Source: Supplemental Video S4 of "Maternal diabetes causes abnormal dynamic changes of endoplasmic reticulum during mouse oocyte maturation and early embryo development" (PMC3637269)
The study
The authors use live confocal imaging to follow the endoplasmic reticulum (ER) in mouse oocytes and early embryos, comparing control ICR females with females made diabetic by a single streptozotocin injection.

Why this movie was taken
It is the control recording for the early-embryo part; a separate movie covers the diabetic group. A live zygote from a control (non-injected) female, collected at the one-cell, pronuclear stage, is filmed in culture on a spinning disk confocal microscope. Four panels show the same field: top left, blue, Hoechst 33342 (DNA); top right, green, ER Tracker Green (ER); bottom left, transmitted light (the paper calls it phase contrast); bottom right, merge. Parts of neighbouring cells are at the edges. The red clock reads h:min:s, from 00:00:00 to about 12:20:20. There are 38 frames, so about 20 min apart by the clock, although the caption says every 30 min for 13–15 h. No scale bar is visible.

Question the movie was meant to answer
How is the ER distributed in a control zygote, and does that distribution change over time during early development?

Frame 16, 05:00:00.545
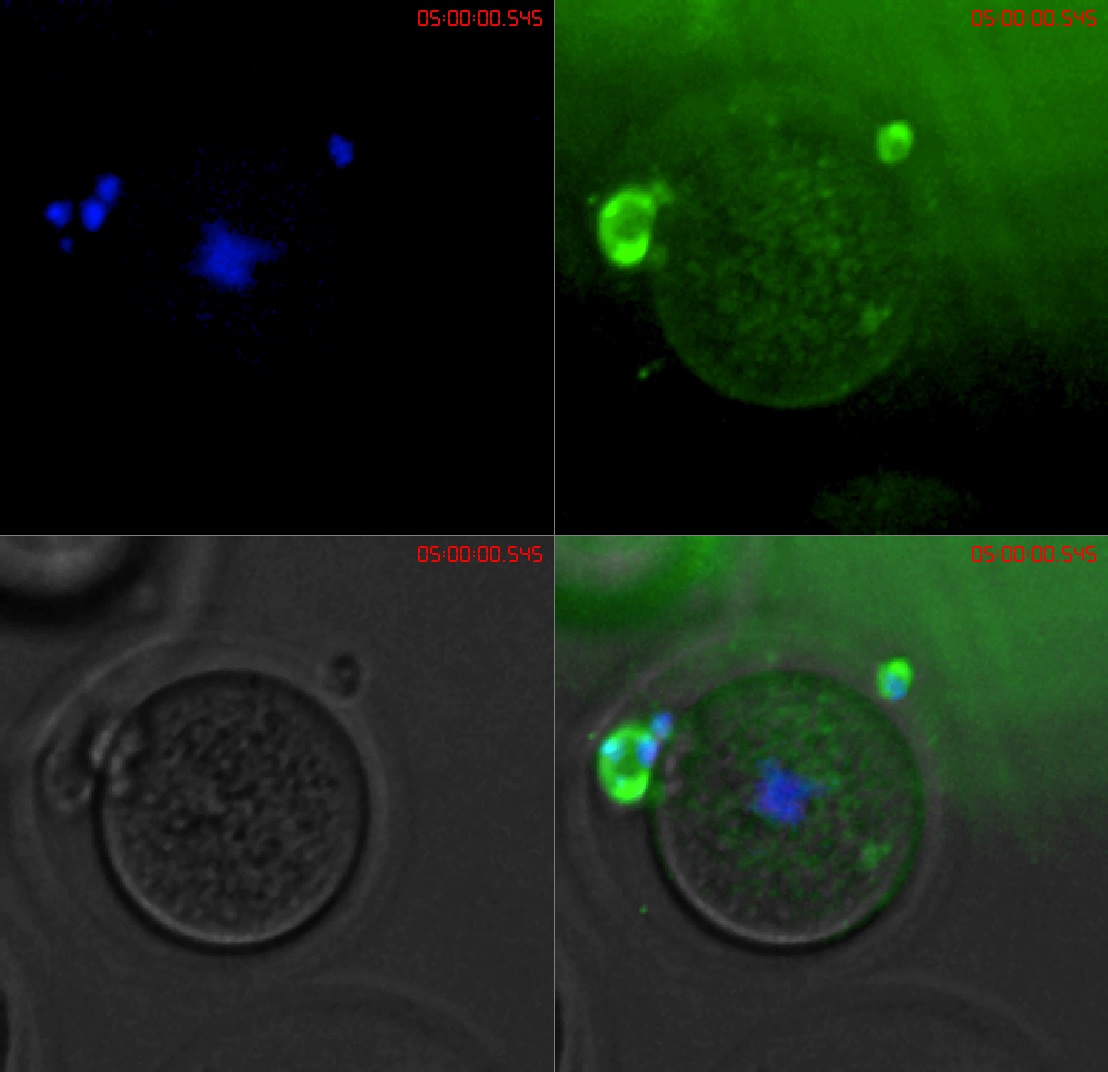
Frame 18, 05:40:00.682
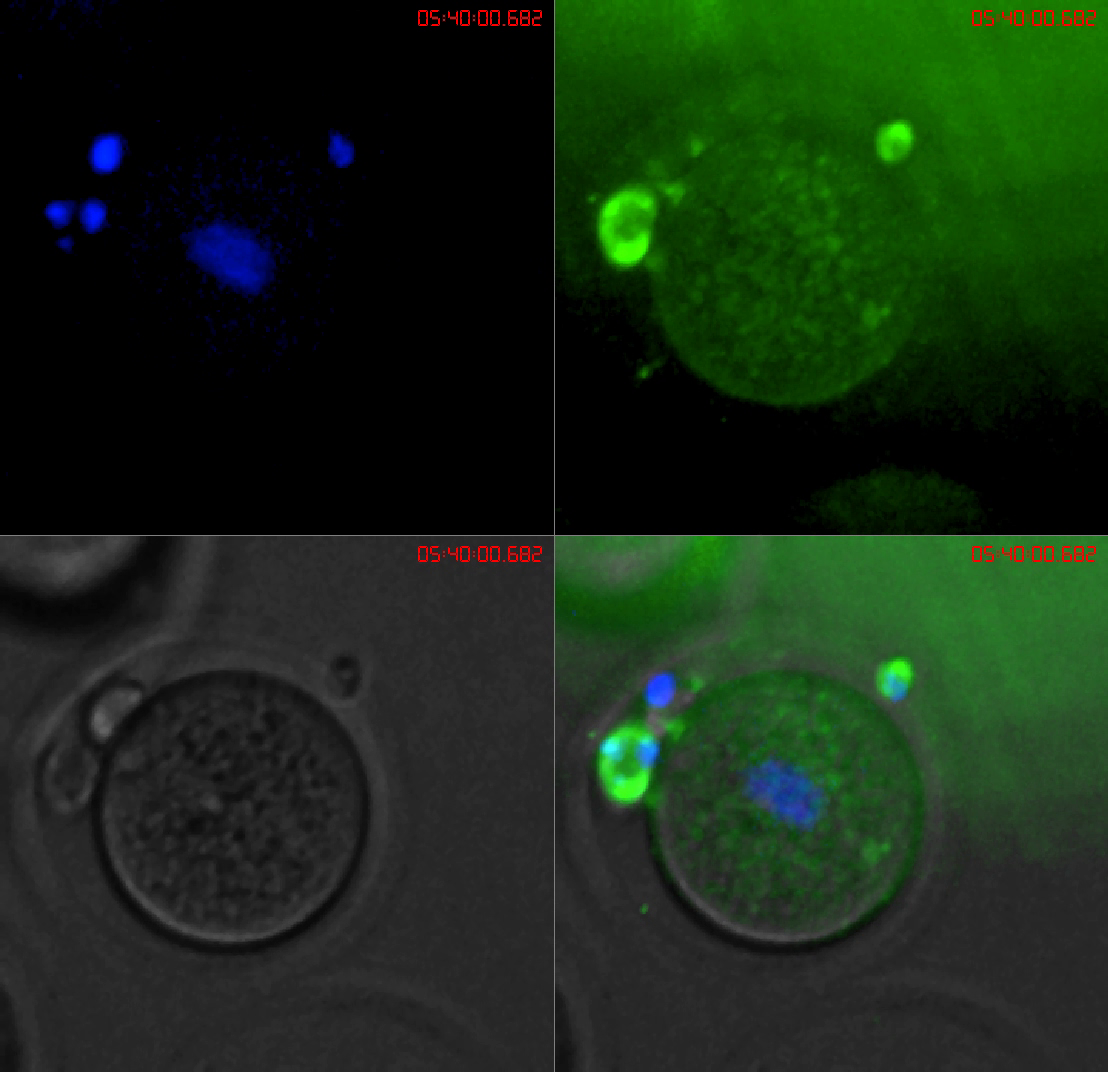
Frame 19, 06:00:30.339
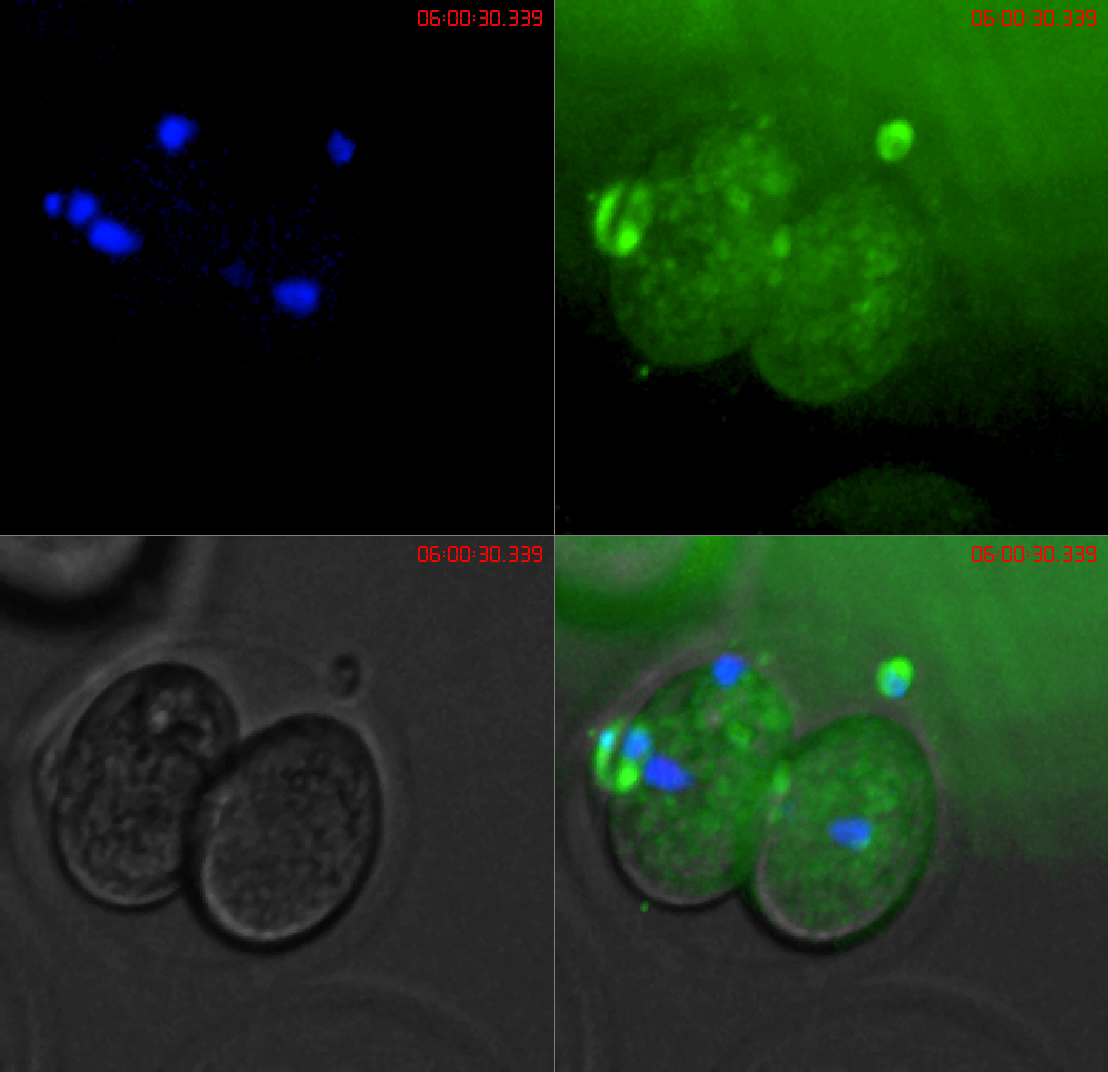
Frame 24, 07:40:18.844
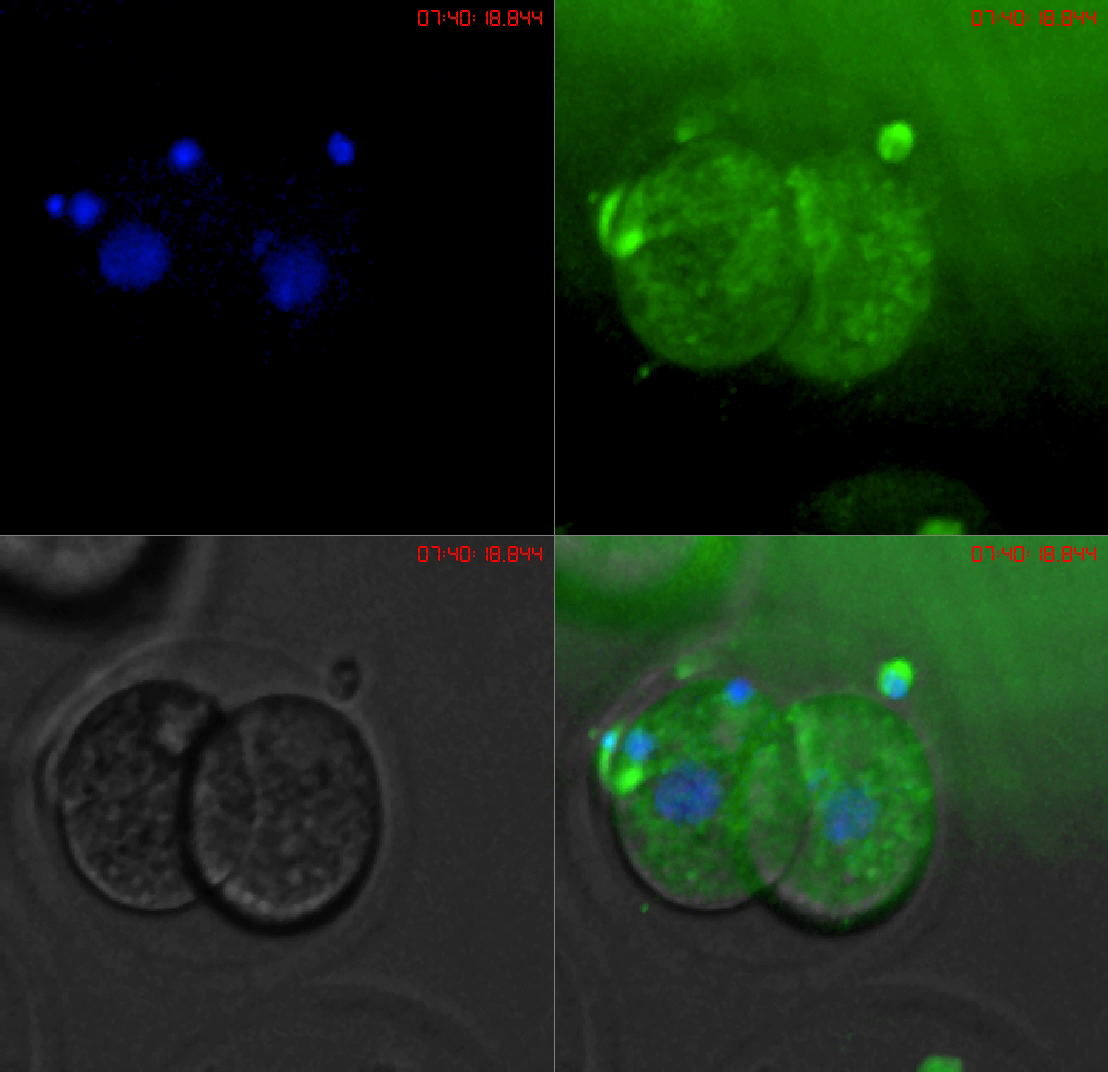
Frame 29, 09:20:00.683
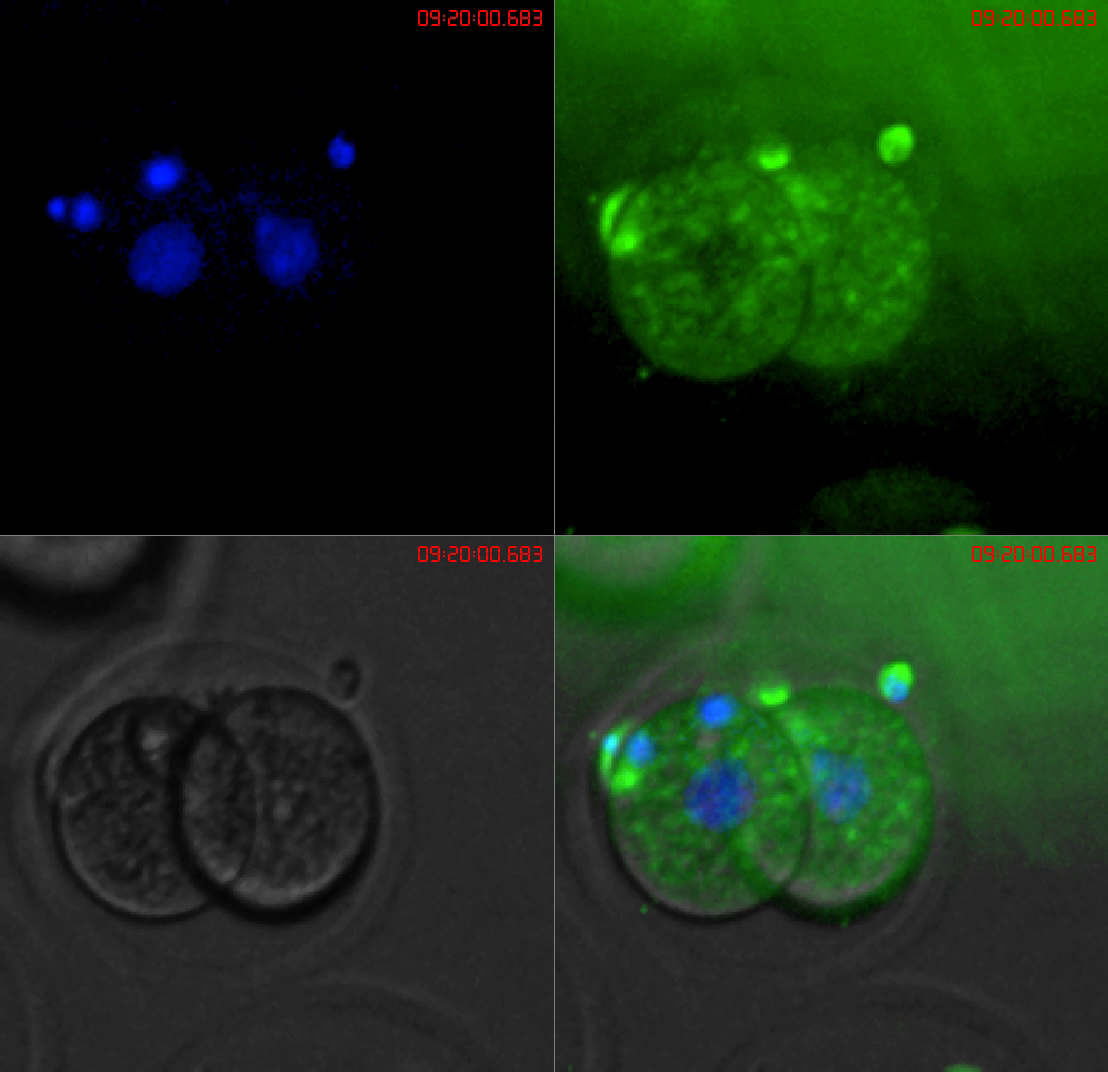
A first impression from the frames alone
DNA left between the sets at first cleavage persists as a nuclear bulge plus a separate spot, in a control embryo that still forms two cells. Seen: a faint Hoechst spot lies on the line between the sets at 06:00, persists beside one re-forming nucleus, looks two-lobed by 07:40, and is then a bulge on the nucleus plus a second spot that keeps its place to the end. Two faint pieces also trailed during gathering at 04:40, and no thin, edge-on plate is seen before division. Established: lagging chromosomes commonly form micronuclei. Inference: incompletely gathered chromosomes missegregated and formed one or two micronuclei. The link to the 04:40 pieces is a guess, because they cannot be followed from 05:00 to 05:40. It matters because this embryo is the healthy baseline; Hoechst illumination could itself have caused the error.

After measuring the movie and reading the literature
Stray DNA persists after a mouse embryo's first division
In the one control mouse embryo filmed here, a little DNA lagged between the two sets at the first division, then appeared as a bump against one new nucleus and a tiny separate spot that lasted to the end of filming.

Tests this claim needs and cannot have here: depth, a nuclear envelope marker, a chromosome count and an unlit embryo. The count is 1 of 1 control embryo.

A zygote must share two parental chromosome sets exactly at its first division. In this embryo the pronuclei break down near 04:00 and two cells are present at 06:00. In that first frame a faint DNA spot lies exactly on the line between the sets, nearer the right one, at 70 levels when no other searched cytoplasm position exceeds 35.

The signal persists. By 08:00 there are clearly two parts. One closes on the right nucleus and stays as a bump, 26-30 px from its centre from frame 28. The other remains a small separate spot to the end, above every other cytoplasm position in 13 of 14 frames and equal to the maximum in one. It is not ER dye seen in the blue channel: brighter green debris beside it has almost no blue.

So the observation is confirmed. Lagging chromatin at first anaphase is the best reading (about 80%); a true micronucleus within a blastomere is less sure (about 60%). Against it, frames 21-24 list one peak rather than two, and after frame 28 the far spot keeps nearly constant distance from both polar-body DNA bodies as well as from the nucleus. The cells overlap in view, so its host cell is inferred. The pieces seen at 04:40 are real, but they are lost in the main mass and could be ordinary chromosomes still gathering.

The only other first cleavage, one diabetic zygote in S5, shows no such spot just after division, although the same detector finds a matched synthetic spot in every placement. One embryo per group gives no rate and no comparison; the three oocyte movies cannot test it.

The paper's text never mentions the event, yet Figure 5A prints it in the 12h40' and 13h Hoechst panels. It uses this embryo as a control for ER only.

The event is known. In ICR mouse embryos imaged with H2B-mCherry, micronuclei formed at first mitosis in 9 of 245, and sequenced micronucleated embryos were aneuploid, one with the micronucleus touching the nucleus. Dye plus light can disturb anaphase in cultured human cells, but this movie cannot separate that from spontaneous error. What is left as new is small: an unremarked example in a control embryo that is printed in the paper.

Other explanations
1. Polar-body fragment or debris (about 20% for the far spot, 5% for the frame 19 spot). For: steady distance to polar bodies after frame 28, overlapping cells. Against: the frame 19 spot is on the division axis, and the far spot emerges beside the near lobe at frame 25, about 108 px from either polar body; its distance to polar body A changes 109 to 91 px over frames 25-28.
2. Late joiner that re-enters the nucleus (about 20% for the near lobe). For: it closes to 26-30 px and stays. Against: still a distinct bump at the end; in PMC6972754 an embryo with a micronucleus touching the nucleus was still aneuploid.
3. Chromatin bridge remnant rather than whole chromosomes (about 20% within the lagging reading): no thread seen, a thin one would be missed at 20-min sampling.
4. Green bleed-through or compression (under 5%): a check.
5. Cause: Hoechst plus light, culture, or spontaneous error; none tested.
6. The 04:40 pieces as ordinary chromosomes still gathering: likely; the S5 zygote also shows an outlying piece while gathering, then no lag.

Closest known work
Nearest, PMC6972754 (opened passages): live H2B-mCherry imaging of ICR mouse IVF embryos. Micronuclei formed at first mitosis in 9 of 245 embryos (3.7%); another series had 1 of 231 blastocysts/embryos as reported. All sequenced embryos with micronuclei were aneuploid, including one whose micronucleus touched the nucleus. Same: strain, division, lagging DNA and persistent body. Differs: label, IVF, many embryos, sequencing. Left as new: only that this particular diabetes-study control shows such an event, unremarked.
PMC10509460 (opened passages): SiR-Hoechst plus light gives anaphase bridges in human cell lines; cites Hoechst 33342 phototoxicity. Different dye and cells.
PMC10875028 (opened passages): review of embryonic micronuclei; its passages only list Vazquez-Diez 2016 on mouse micronuclei as a reference, which I could not open.
PMC8722392 and PMC9643329: abstracts only; lagging chromosomes in Smc3-deficient mouse zygotes, and error-prone first mitosis in human embryos.

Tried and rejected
Noise: rejected for the near lobe in 20 of 20 frames and the far spot in 13 of 14. Green bleed-through as sole source: rejected. Excluding polar-body origin by motion: failed after frame 28, since those distances are also steady. Continuous two-track split from frame 20: not supported in frames 21-24. Link to the 04:40 pieces: not established. S5 insensitivity: rejected by injection, but S5 sampling could miss anaphase itself; its later faint spot near (300,224), DoG 10-24, beside a polar body was left undecided. S3 shows DNA in several pieces after polar-body extrusion, which is meiosis and not counted.

